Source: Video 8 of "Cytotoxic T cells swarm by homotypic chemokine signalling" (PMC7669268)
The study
The authors place a dense mass of cells in collagen (a "tumouroid") at the centre of a well, surround it with a collagen gel containing dispersed T cells, and film how the T cell population moves over hours. Most of the work uses mouse T cells; this part uses primary human ones.

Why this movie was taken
It tests human T cells from healthy donors' blood, with beads in place of tumour cells. The central mass holds human T cells (magenta, dye-labelled) mixed with beads and pre-stimulated for 3 h; the gel around it holds other human T cells (green, a different dye). Left: control beads coated with IgG. Right: beads coated with anti-CD3 and anti-CD28 antibodies, which activate T cells. Whole wells were imaged by tiled, stitched confocal microscopy (10x), one image every 5-6 min, with correction for brightness fluctuations. The printed clock runs from 00:00 to 14:00 (14 h). Scale bar 500 µm.

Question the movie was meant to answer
How are the surrounding T cells distributed around the central mass over time, and does this differ between the two bead conditions?

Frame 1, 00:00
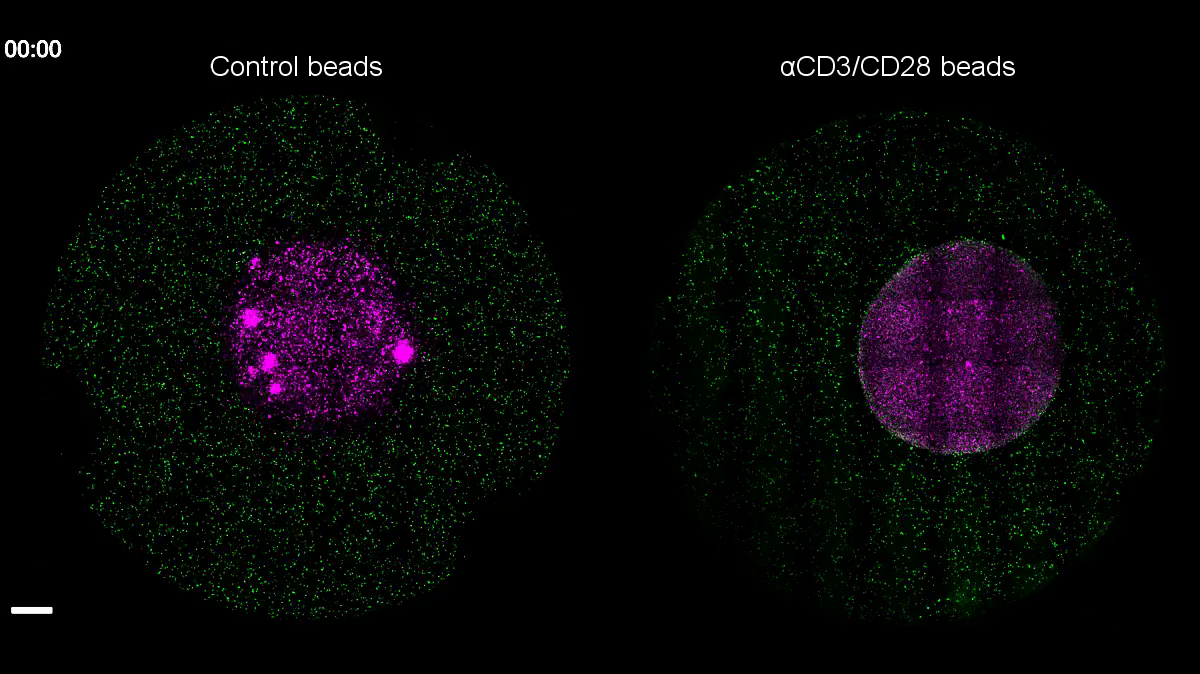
Two populations of human T cells share each well: a dense central mass of T cells mixed with beads, and recruitable T cells scattered through the surrounding collagen. Anti-CD3/CD28 beads cross-link the T cell receptor complex and supply costimulation, mimicking a target cell without any tumour present; IgG beads should not. Human T cells stimulated this way are known to release CCR5 ligands [PMC2567041], the family that includes CCL3 and CCL4, which other T cells can sense if they carry CCR5. The experiment therefore asks whether activated T cells alone can draw in distant ones, which must crawl through collagen across as much as about 2.5 mm of gel on the widest side.

At time zero the outer T cells are still dispersed in both wells. Around the control mass they are spread almost evenly, with no build-up at its border; around the activated mass they look patchier, but dim bands that also cross the mass point partly to uneven imaging across tiles. The activated mass has a thin pale rim where both dyes seem to overlap. This could be a few early arrivals, since the central cells have already had 3 h of stimulation, or simply cells and signal caught at the gel boundary. The control mass contains several large bright clumps, probably aggregated T cells. Directed movement cannot be judged yet.

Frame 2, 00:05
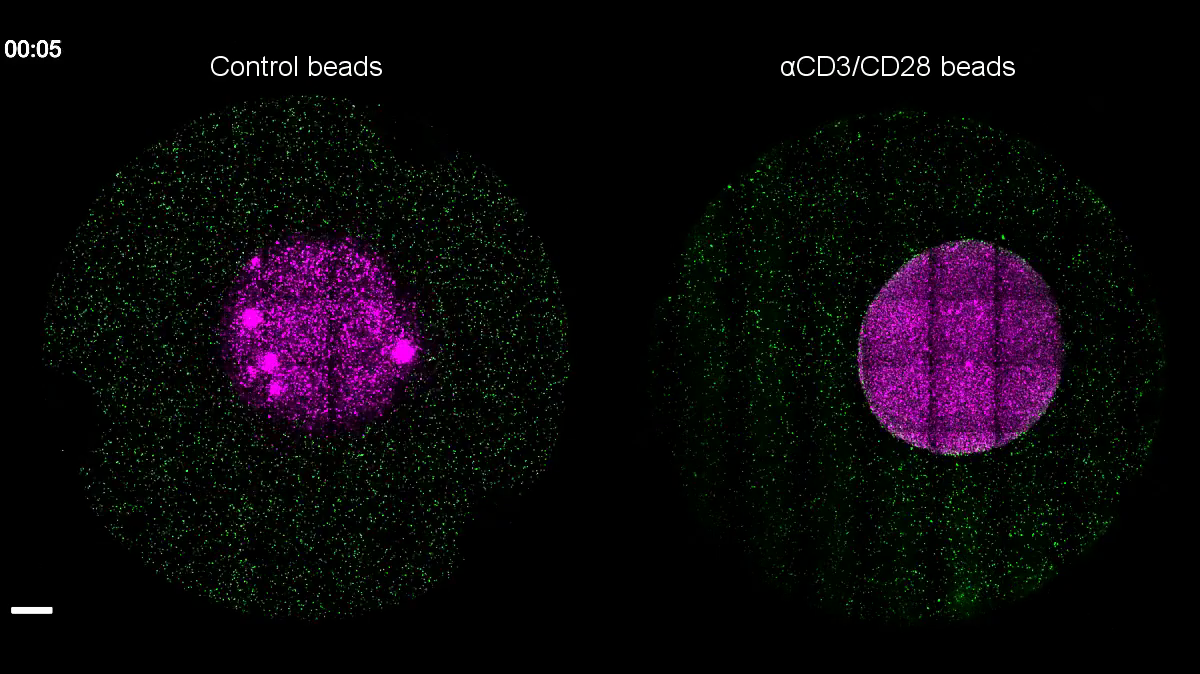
The outer T cells have not visibly redistributed in either well: they remain scattered through the collagen, with no new crowding at the border of the control or the activated mass. This is expected even if a signal is already spreading. T cells in collagen typically crawl at several micrometres per minute, so five minutes allows a few tens of micrometres of travel, tiny beside the millimetres of gel they may have to cross.

The central T cells look brighter in both wells, but a preloaded dye cannot increase with activation, and the shared jump with sharper tile seams points to imaging, so it says nothing about bead stimulation. Those seams also strengthen the earlier suspicion that the bands in the activated well are not biological.

The pale rim around the activated mass persists without clearly thickening, so early arrivals and cells trapped at the gel boundary both remain possible.

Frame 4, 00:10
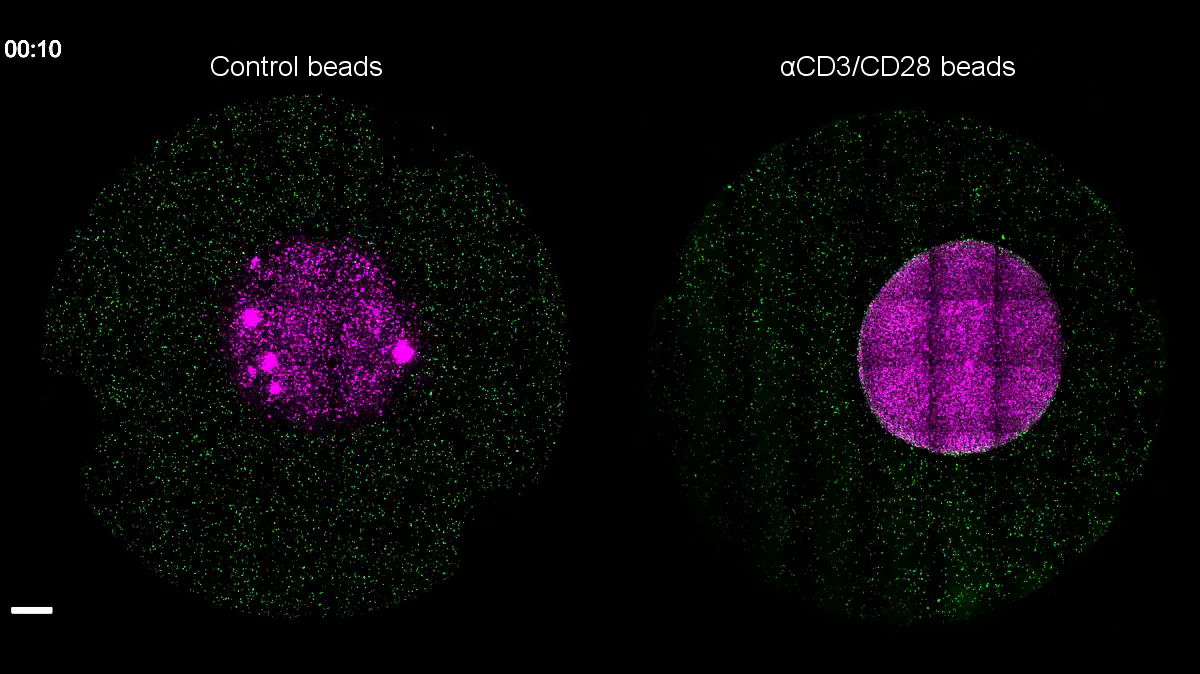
The outer T cells still show no net redistribution in either well. They stay dispersed through the collagen, with no new crowding beside the control mass and no thickening of the rim around the activated one. Individual cells may well be crawling, but at this magnification and interval, short random steps would leave the population's distribution unchanged. An attractive signal would show only once many small biased steps had added up.

The bright clumps in the control mass keep their positions and sizes, so they are stable aggregates, neither dispersing nor visibly gathering neighbours. Because they formed with IgG beads, clumping alone cannot be taken as a sign of receptor stimulation; they probably date from preparation of the mass. The T cells between them look slightly dimmer, reversing part of the earlier brightening, which fits imaging fluctuation better than cell loss or movement.

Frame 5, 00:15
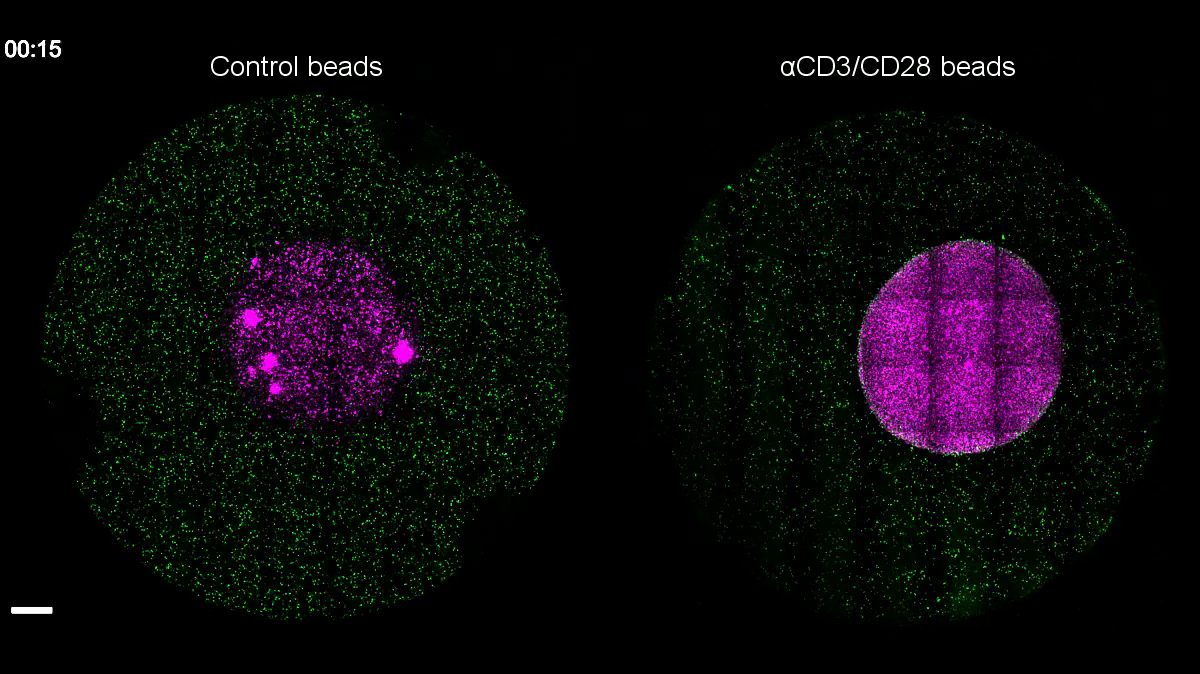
The outer T cells have still not redistributed in either well. Around the control mass they look more numerous, but they brighten all the way out to the edge of the gel, with no preference for the border of the mass. Recruitment would instead enrich cells near the mass and eventually thin them farther out, and five minutes is too short for proliferation. More cells have therefore probably just crossed the detection threshold through a brightness fluctuation, so near-to-far distribution is a safer readout than apparent cell number.

The two labelled populations also remain largely separate in the control well: few outer T cells appear inside the mass, and its own T cells stay mostly within their original boundary, with the aggregates fixed in place. Around the activated mass, the pale rim is unchanged, so at 15 minutes neither bead condition shows measurable attraction.

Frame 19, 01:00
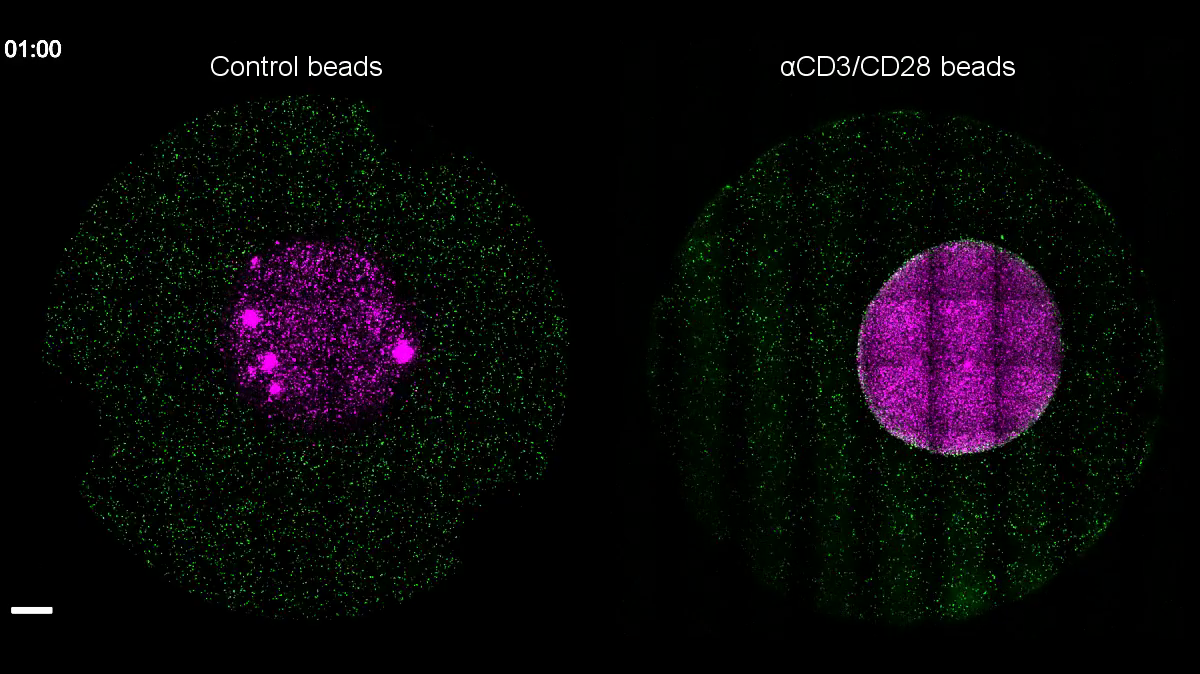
The outer T cells are starting to accumulate at the border of the activated mass. From 00:15 to 01:00 their signal in the outermost 100 µm of the mass rises steadily by about a fifth, well beyond frame-to-frame variation. The gel within about a millimetre rises far less, and the central cells' own dye does not brighten, so a general brightness change is not enough to explain it. T cells from the nearest gel are probably reaching the border first, and the rim looks more continuous, especially along its upper and left borders.

Cells crawling at several micrometres per minute with frequent turns would probably net only one or two hundred micrometres in an hour, whereas a small secreted chemokine could diffuse several hundred. Cell travel, more than signal spread, may therefore limit the early response. No zone of depletion is evident, and random crawlers that stick at the border would give the same rim, so attraction is not shown.

Around the control mass, the outer cells gain no rim. Their apparent number flickers up and down throughout the gel, so it reflects brightness rather than death or departure. The control aggregates stay fixed, without recruiting outer cells.

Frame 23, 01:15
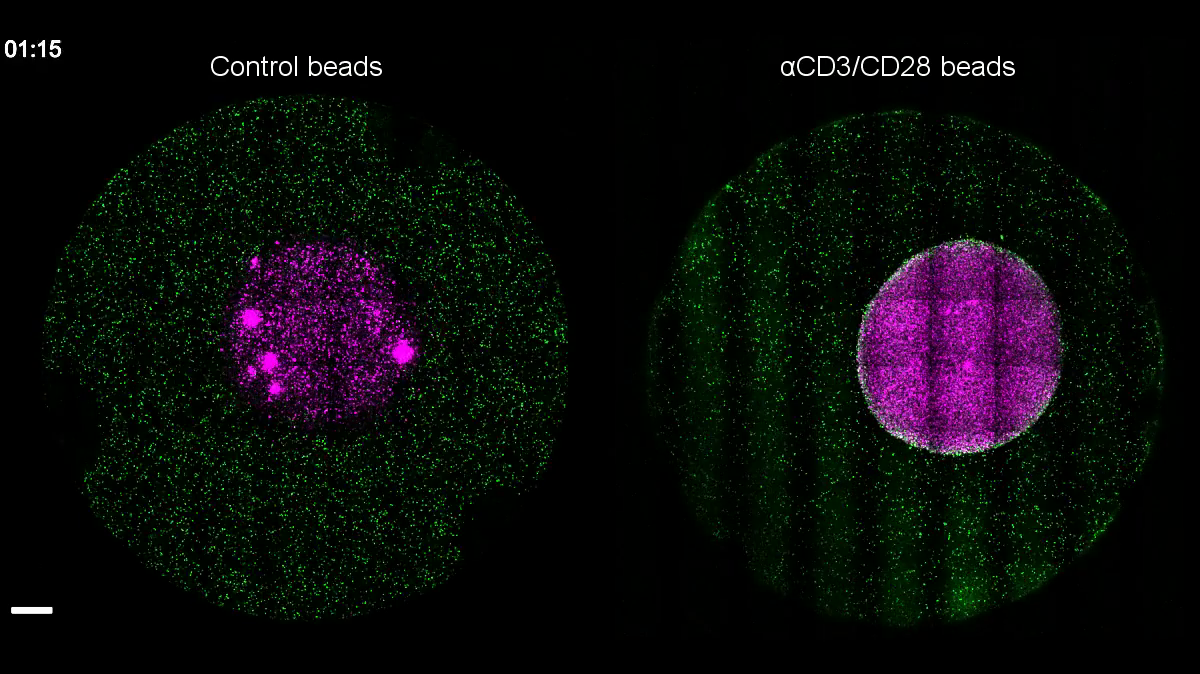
The outer T cells go on joining the border of the activated mass. From 01:00 to 01:10 the rim gains about another tenth while the gel and the core of the mass stay nearly level, extending the slow rise of the first hour. That steady relative gain makes cells merely lodged at the boundary from the start an insufficient explanation.

At 01:15 everything labelled with the outer cells' dye brightens at once in this well, out to the far edge of the gel. Cells cannot be recruited or divide that fast, so the jump is a detection change, and the brighter rim at that moment must not be counted as arrivals.

Around the control mass, the outer cells flicker in brightness but neither pile up at the border nor enter in visible numbers, and the aggregates stay put. The two conditions have begun to differ, which fits signalling by activated central cells, although the rim is still thin and cannot tell cells drawn in from cells that arrived by chance and stuck.

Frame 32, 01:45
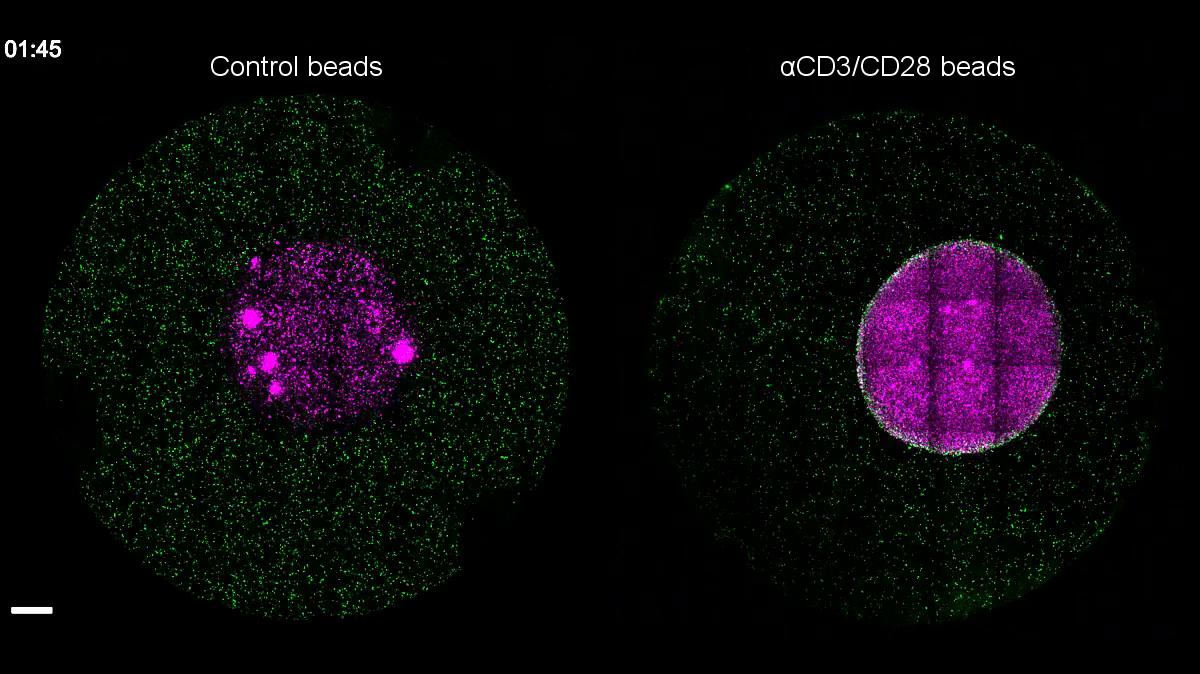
The outer T cells keep building up at the border of the activated mass. Up to 01:40 the rim gains about a tenth while the gel around it, near and far, stays almost level, and the build-up is now visible round much of the circumference.

In a single five-minute step at 01:45 the gel then seems to empty, together with the background bands. Crawling cells could not clear that much gel so fast, and most scattered cells remain detectable as dimmer points, so this is largely a loss of background glow rather than death or recruitment. It also settles that the bands were uneven imaging, not patchy cell density. The same step dims the rim, but far less than the gel, which by itself proves nothing because background weighs less on densely packed cells; the gain before it is the sounder evidence.

Around the control mass, the outer cells stay dispersed and the aggregates fixed, with no rim. The conditions are therefore diverging, probably because only the activated central cells attract or hold neighbours. Chemokine release remains unseen.

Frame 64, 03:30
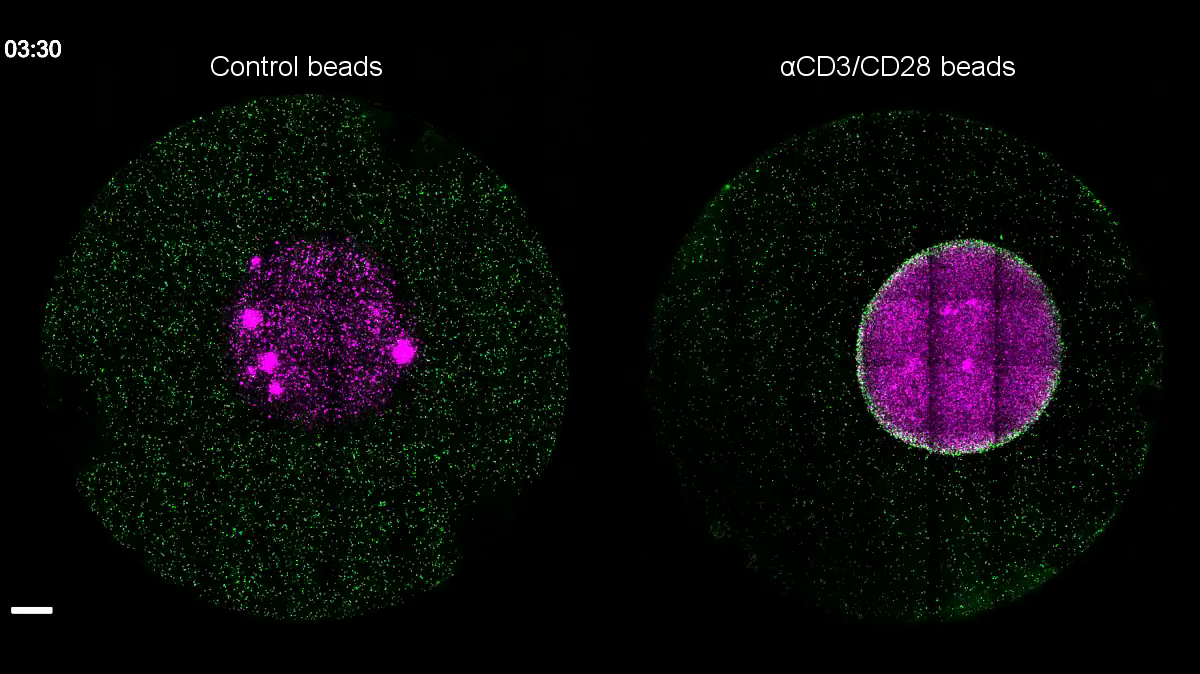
The outer T cells are now accumulating plainly at the border of the activated mass. Their signal in its outermost 100 µm rises by about 40% while the distant gel gets no brighter, and the rim becomes continuous around most of the circumference, including the right side where it was faint. The rise is smooth and continues that of the first hours.

The control mass gains no such rim, so the build-up probably depends on receptor stimulation of the central T cells. They may be releasing chemokines such as CCL3 and CCL4 that bias nearby cells inward. Alternatively, randomly crawling cells may stick on reaching activated cells or beads. Both fit a narrow band fed from the nearest gel; no clear gradient farther out yet separates them.

The band also extends slightly farther into the mass: its inner half-height moves from roughly 90 to 100 µm inside the border while the outline of the mass stays put, so arriving cells are probably entering its outermost layer. Almost none are visible deeper. Scattered outer cells look paler in both wells, so the rim's pale tone need not mean mixing with central cells.

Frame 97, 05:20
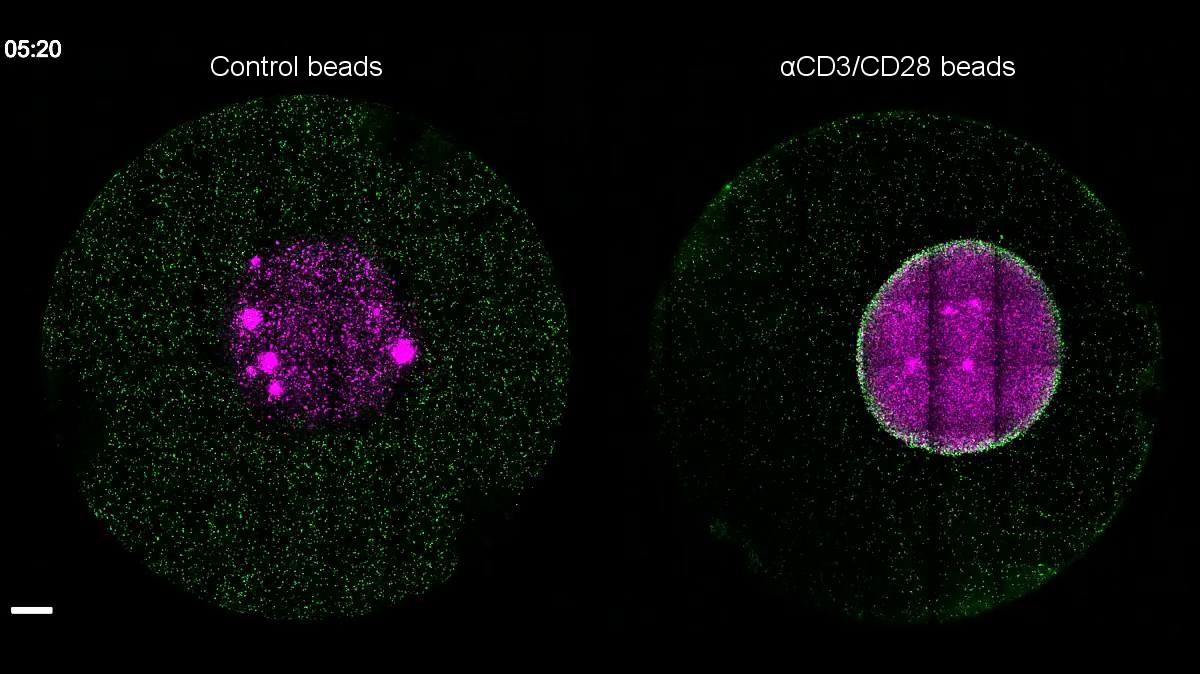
The outer T cells go on accumulating at the border of the activated mass, more slowly than before but clearly. Total band signal rises by about 15% over almost two hours, and the gain is larger in the layer 100-200 µm inside the border, about a quarter, than in the outermost layer. Arriving cells are therefore not just lining the surface; they are probably pushing into the margin of the mass or being displaced inward by later arrivals. Adhesion to activated T cells or beads, or local chemokine, probably holds them there. The core shows almost none.

The gel around the activated mass thins, as recruitment would predict, while the control gel does not. The loss is about equal near and far, however, so dimming of this well could contribute and depletion is not established. Attraction from afar and capture of random crawlers both remain possible.

Inside the activated mass, compact clumps of its own T cells are standing out more from their surroundings, without moving. Activated T cells can aggregate through LFA-1 and ICAM-1 [PMC6143661], though focus could also sharpen them.

Around the control mass, the outer cells stay dispersed with no crowding at its border, and the aggregates remain fixed. T cells with IgG beads are therefore not enough to build a rim.

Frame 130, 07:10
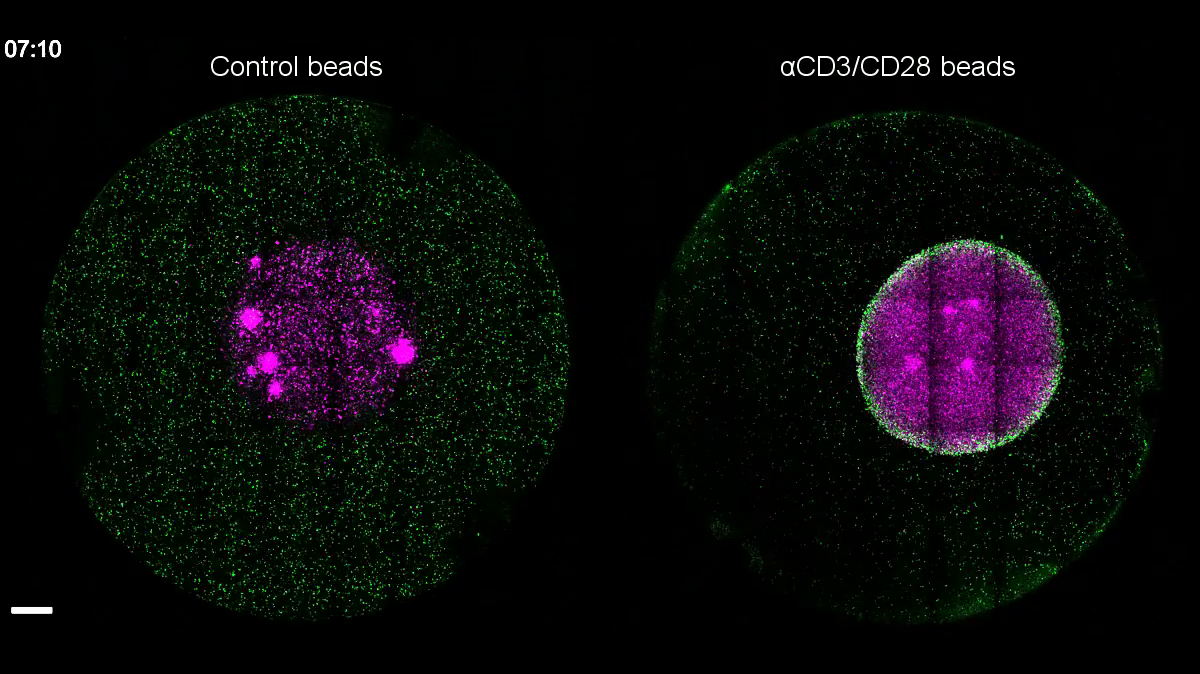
The outer T cells are still joining the band around the activated mass, and the band is growing inward. Its total signal rises by nearly a fifth over these two hours. The outermost layer gains about a tenth, the layer 100-200 µm inside the border about a fifth, and a faint tail now reaches 200-300 µm, while the outline of the mass does not move. Cells are therefore entering the margin, probably by crawling between central cells or under pressure from later arrivals, although the core remains nearly free of them.

The surrounding gel dims and holds fewer detectable outer cells, near and far to about the same degree. Recruitment would remove cells, but an equal loss everywhere also fits dimming of this well. If it is real, cells from farther out must be refilling the near gel, so long-range attraction and local capture remain unresolved. The rim also looks less pale, but the scattered cells of the control gel shift the same way, so tone says nothing about mixing.

Around the control mass, the outer cells stay dispersed without a border band and the aggregates remain fixed. With about seven hours of crawling failing to build a rim there, receptor stimulation looks increasingly necessary for the build-up.

